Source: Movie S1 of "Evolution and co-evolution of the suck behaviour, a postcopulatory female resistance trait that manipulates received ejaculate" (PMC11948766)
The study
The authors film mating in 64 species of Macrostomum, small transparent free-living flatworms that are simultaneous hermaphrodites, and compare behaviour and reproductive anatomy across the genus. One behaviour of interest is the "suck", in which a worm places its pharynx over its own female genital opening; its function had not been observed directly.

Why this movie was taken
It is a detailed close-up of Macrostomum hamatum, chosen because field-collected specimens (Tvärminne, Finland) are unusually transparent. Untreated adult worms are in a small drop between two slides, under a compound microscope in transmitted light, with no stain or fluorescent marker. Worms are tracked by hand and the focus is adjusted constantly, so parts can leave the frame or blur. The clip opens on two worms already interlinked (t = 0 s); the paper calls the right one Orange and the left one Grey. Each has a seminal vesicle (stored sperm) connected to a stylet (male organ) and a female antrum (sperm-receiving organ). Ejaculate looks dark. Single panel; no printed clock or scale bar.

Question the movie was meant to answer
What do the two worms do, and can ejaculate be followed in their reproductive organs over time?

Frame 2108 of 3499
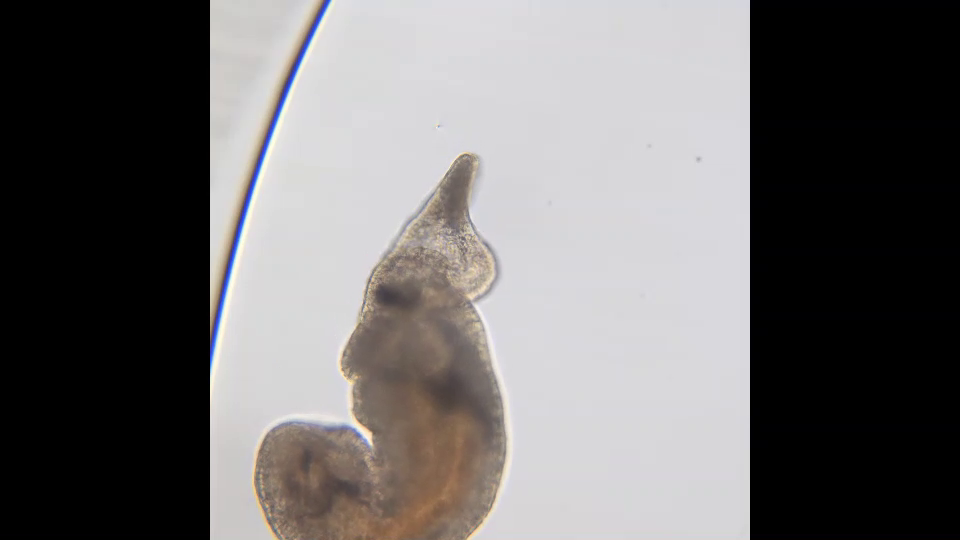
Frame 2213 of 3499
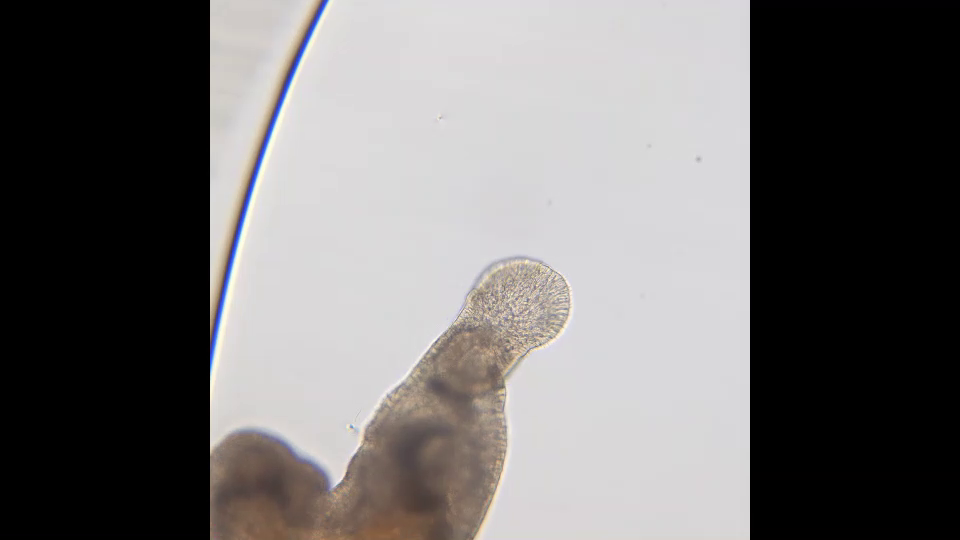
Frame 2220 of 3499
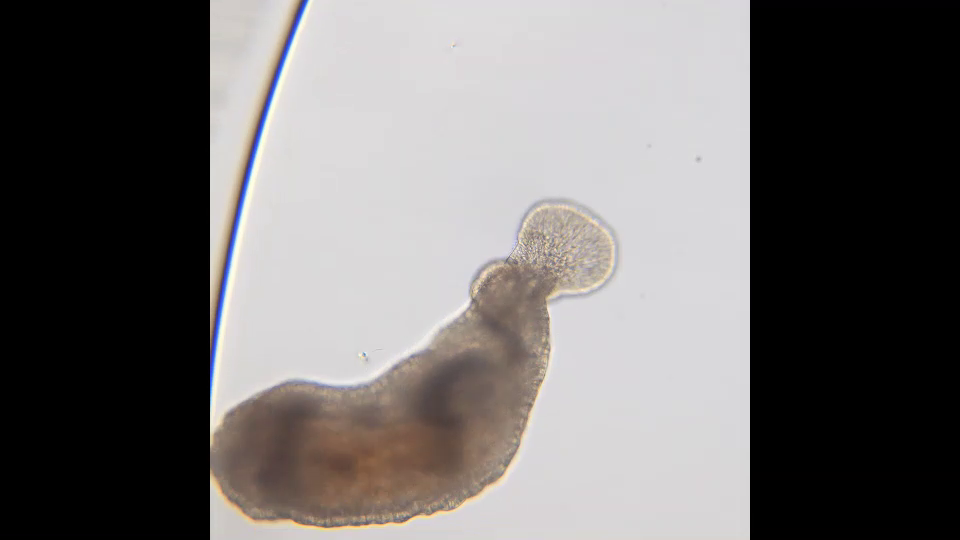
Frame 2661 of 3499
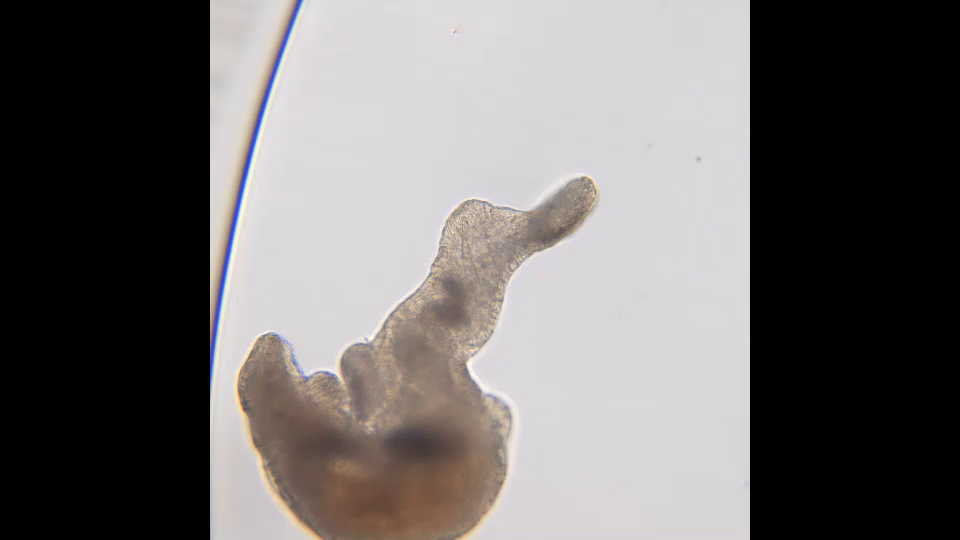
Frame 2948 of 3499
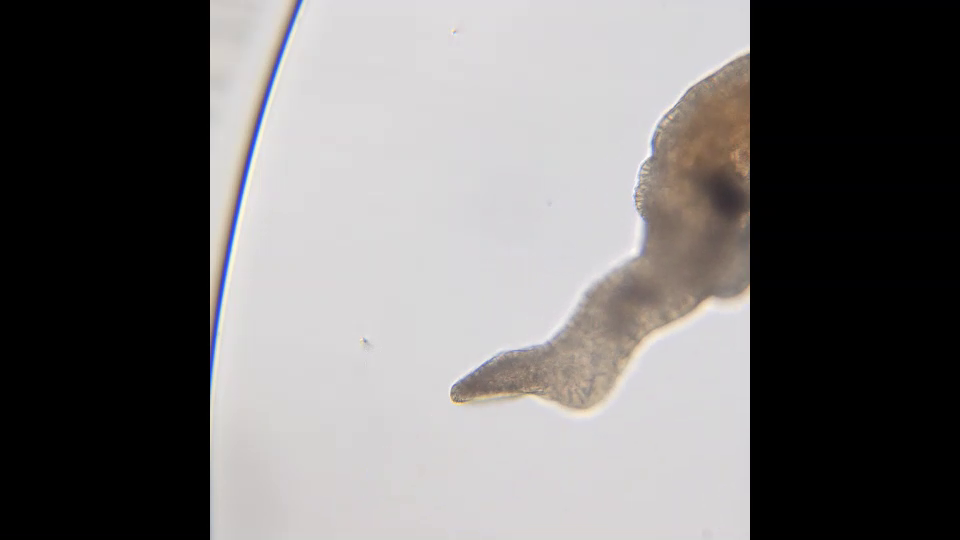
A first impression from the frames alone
The presumed antrum bulges out and a granular tuft appears on it before the mouth region arrives. Seen: the flank is nearly smooth at 2296. By 2396 a rounded chamber stands out ahead of the lobe, and fine granular material lies between it and the approaching mouth bump. The order implies that Grey's own muscles begin expulsion and the mouth then collects the material, so suction would not have to empty the antrum by itself. Prior knowledge: the notes cite an earlier report of sperm being partly pushed out before the mouth is placed in this species, so the novelty lies in seeing the order directly. Inference: the tuft is sperm or secretion.

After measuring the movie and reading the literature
Worm pushes out some sperm before sucking
In one filmed flatworm, the sperm-receiving chamber pops out about two seconds before the worm's mouth touches its own female opening, and a small tuft of material that the authors call sperm appears on it before contact; the authors already report this.

Macrostomum worms mate reciprocally and often then place the pharynx over their own female opening and suck. The first reader noticed that in Grey the presumed antrum bulges and a granular tuft appears on it before the mouth region arrives.

What could not be tested comes first. No sperm label, muscle manipulation or other movie was available, so the tuft's identity, the cause of the bulge and how general this is rest on inference. The claim is about one event: 1 of the 2 sucks in this movie. In the other, Orange's antrum also bulges, but the fold covers the opening and no free tuft can be seen.

For Grey the observation holds. The outline is smooth at frames 2293-2317. A bump starts at 2323 and is a rounded chamber 70-80 px wide by 2335-2341; one row of the outline moves 47 px in 24 frames. The mouth bump is then about 60 px away. The gap closes to 20 px at 2377. At 2383 a fuzzy tuft stands on the bulge: 109 dark pixels in the cleft against 6 one sampled frame earlier, while a control edge shows none. The jump survives thresholds of 10 to 25 grey levels but not 5, where edge shading dominates. The surfaces meet around 2401-2407. There is no cut and focus is steady as the bulge grows. Against a clean start, a few specks are present earlier, so part of the tuft may have turned into view.

That the worm itself begins expulsion and the mouth follows fits best. That suction need not empty the chamber is not supported: the tuft is tiny, and the paper's plot puts most of this recipient's loss across the suck. The plot does show a smaller fall before it, but of the six traces about three show that and three do not, and area in a deforming chamber is not amount.

None of this is new. The paper says some sperm is ejected at 80 s, 'notably before the pharynx makes contact'. Figure 3 draws the bulge at 77.5 s and the tuft at 78.5 and 79.4 s, with the mouth still apart. The Discussion names muscular contraction as the likely cause. PMC8802240 had already stated, from a personal communication, that sperm is partially pushed out before the mouth is placed in this species. I add only frame-level timing: the bulge leads contact by about two seconds, the tuft by about 0.7 s. The finding is real and already reported, so I score it low.

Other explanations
1. Bulge revealed by rolling or refocusing: ~5%. Against: outline moves 47 px in 24 frames with steady focus. For: the worm is bending.
2. Tuft already present and turned into view: ~15-20%. For: specks from ~2365, small counts at 2341-2353, the bulge tilts, debris focus varies at the time. Against: jump from 6 to 109 dark pixels in six frames, robust at thresholds 10-25. Frames 2378-2382 were unavailable.
3. Tuft is secretion, not sperm: ~15%; cannot be excluded without a label. Cilia are unlikely since the control edge shows 0-1 pixels.
4. Passive squeezing by body folding: ~15% for the ejection; less for the bulge, which forms while the gap is still ~60 px.
5. Mouth touched first out of the focal plane: ~5%; the cleft shows bright background until ~2395.

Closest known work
Nearest: PMC11948766 (opened; source paper): same animal, same moments, same order, same muscular explanation. Left as new: only the frame-level timing and pixel counts.
PMC8802240 (opened): in M. hamatum 'sperm can be observed to be partially pushed out from the antrum even before the worm places its mouth on the female genital opening' (P. Singh, pers. comm.), linked to muscular contraction. Same phenomenon; no film shown in the passage read.
PMC7393371 (opened): suck behaviour in M. lignano; sperm seen sticking out after a suck, no pre-contact ejection in the passages read.
PMC7336406, PMC6953679, PMC10092323: search hits only, not opened.

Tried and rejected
Dark-mass threshold in the antrum region: fell over the window (e.g. <80 grey: 3605 at 2329 to 1683 at 2395), which would favour early loss, but it includes other dark tissue and shifts with bending, so it was not used. Row-gap values after contact measure space above the closed cleft. Tuft count at threshold 5 is swamped by edge shading. Orange's opening is covered by its folding front and the partner, so its lack of a visible tuft is not a true negative.

